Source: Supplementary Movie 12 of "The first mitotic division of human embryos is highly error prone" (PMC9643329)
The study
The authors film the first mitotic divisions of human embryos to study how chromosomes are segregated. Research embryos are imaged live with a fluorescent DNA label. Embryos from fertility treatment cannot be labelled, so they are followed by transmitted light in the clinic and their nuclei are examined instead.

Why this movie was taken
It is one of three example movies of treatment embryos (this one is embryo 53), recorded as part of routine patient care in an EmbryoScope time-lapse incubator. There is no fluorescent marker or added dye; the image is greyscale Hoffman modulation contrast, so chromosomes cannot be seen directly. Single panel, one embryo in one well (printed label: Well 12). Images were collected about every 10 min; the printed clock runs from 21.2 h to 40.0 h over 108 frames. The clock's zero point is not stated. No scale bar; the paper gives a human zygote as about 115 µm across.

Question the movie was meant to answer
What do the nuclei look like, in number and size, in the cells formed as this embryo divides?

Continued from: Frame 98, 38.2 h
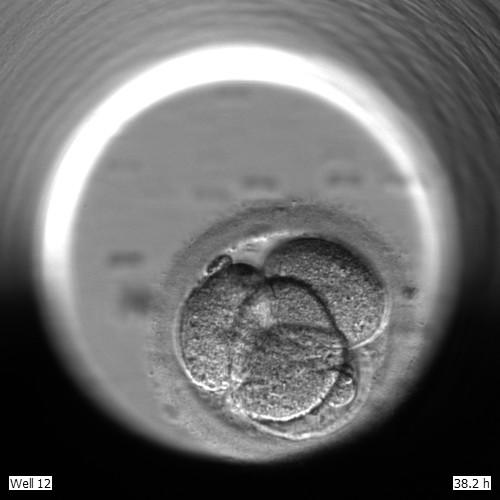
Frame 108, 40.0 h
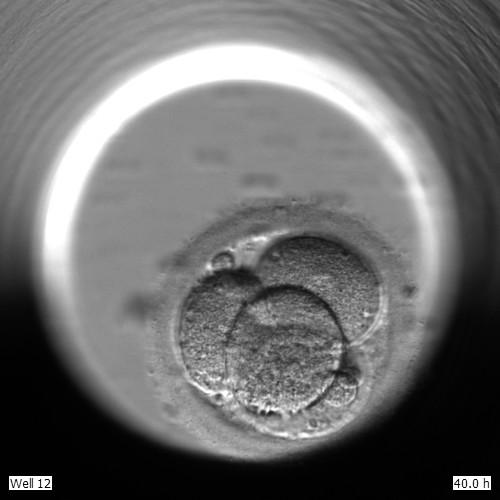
The embryo ends the movie in a probable four-cell interphase, with no new furrow in almost two hours and its cells settling into stable contacts. The central profile rounded up, and its boundary with the strip cell, faint at 38.2 h, soon returned as a smooth curve. This fits cells reaching a balance between cortical tension and adhesion after sliding past each other.

The arc broke into irregular wrinkles around 39.1 h, then blurred without cutting inward. This further disfavours a furrow, but leaves the suspected fourth cell stacked in the central profile less clearly outlined. Surface relaxation is also incomplete: the central profile's lower margin became finely scalloped, probably by small blebs or folds, and tiny vesicle-like bodies appeared in the space beside it. The small body at the strip cell's shoulder rounded into a clear-rimmed sphere, consistent with a polar body or fragment.

Possible interphase nuclei are faint. The pale patch beside the arc, about 13 µm across, persists without an envelope, and a second elongated pale patch became visible in the first oval from about 39.1 h and lasted to the end. In the strip cell two rounded bodies of about 7–8 µm appeared, one lasting and the other clear only at 39.3–39.5 h. Any of these could be a reforming nucleus or small nucleus, but inclusions and overlap look alike here, so nuclear number and size cannot be scored and accurate segregation is neither supported nor excluded.

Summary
A human zygote must bring two parental genomes into one mitosis, divide them between daughters and rebuild a nucleus in each. Here, two touching pronuclei stayed outlined until 23.5 h and faded by 23.6–23.8 h, consistent with envelope breakdown. After a round, featureless phase, when the hidden spindle presumably assembled, a furrow entered beside the polar bodies at 25.9–26.0 h and crossed the cell by 26.4 h.

Strong ruffling and blebbing followed, probably from actomyosin contraction. This mostly subsided by 29.9 h, leaving two overlapping daughters. They remained undivided for about 10 h, at the short end of the usual human two-cell stage (lower quartile limit 10.67 h in transferred embryos, PMC7676704), which argues against an abrupt multi-way split of the cell. It does not exclude multipolar chromosome segregation: in labelled human zygotes only one of five with multipolar segregation cleaved directly into three or more cells (PMC11199590).

The large daughter lost its central marks at 34.7–35.1 h and cleaved at 36.6–37.1 h; its sister probably cleaved at 37.3–37.9 h. Both rounds of cleavage ended with cells sliding and settling against each other. The embryo finished at 40.0 h with three clear profiles and a probable fourth cell stacked in the central one. Chromosome behaviour and abscission were never visible.

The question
The movie alone does not answer it clearly. The only nuclei I could identify securely are the zygote's two touching pronuclei (about 20–25 µm, 21.2–23.5 h), which existed before any division.

At the two-cell stage, the large daughter held a central cluster of light and dark spots, about 25 µm across (about 29.4–34.7 h), which vanished by 35.1 h, some 1.5 h before that cell furrowed. This timing makes nuclear material the likeliest reading. The cluster never showed one smooth outline and at 33.7–34.4 h resolved into many separate small bodies, which suggests several small nuclei. It could still be one nucleus with nucleolar bodies, because the nuclei of a mononucleated companion embryo also look dotted and faintly outlined. The sister held pale rounded bodies of about 10 µm until 36.5 h that could be small nuclei or inclusions. The movie's published legend states that this embryo formed a nuclear variant at the two-cell stage; these structures are compatible with that, but I could not count or measure the nuclei in this single plane. At the probable four-cell stage I saw only faint pale patches and small round bodies. Not seeing clear micronuclei in one focal plane does not exclude them.

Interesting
The first furrow entered from one side, beside the polar bodies (25.9–26.0 h). The spindle or cortex may be asymmetric near the site of female meiosis. I am confident about the one-sided start in this plane, but not the cause. Three-dimensional imaging of spindle, actin and myosin in research zygotes would test it.

Ruffles and blebs formed where the furrow closed and were largely reabsorbed within a few hours, with milder folding after the second divisions. What resembles fragmentation may therefore be reversible cortical instability. I am fairly confident of the reversal, but not that every piece was recovered. Membrane and actin labels with volume tracking would show which blebs detach.

The sister furrowed roughly 40 min after the large daughter, though overlap makes her timing less certain. Such a lag is ordinary: in transferred embryos the middle half of intervals between the third and fourth cell spans about 0.3–1.2 h (PMC7676704). It is therefore weak evidence for delay from segregation damage, though unequal volume or damage could contribute. Labelled DNA, measured cell volumes and later single-cell genome sequencing in research embryos could separate these.

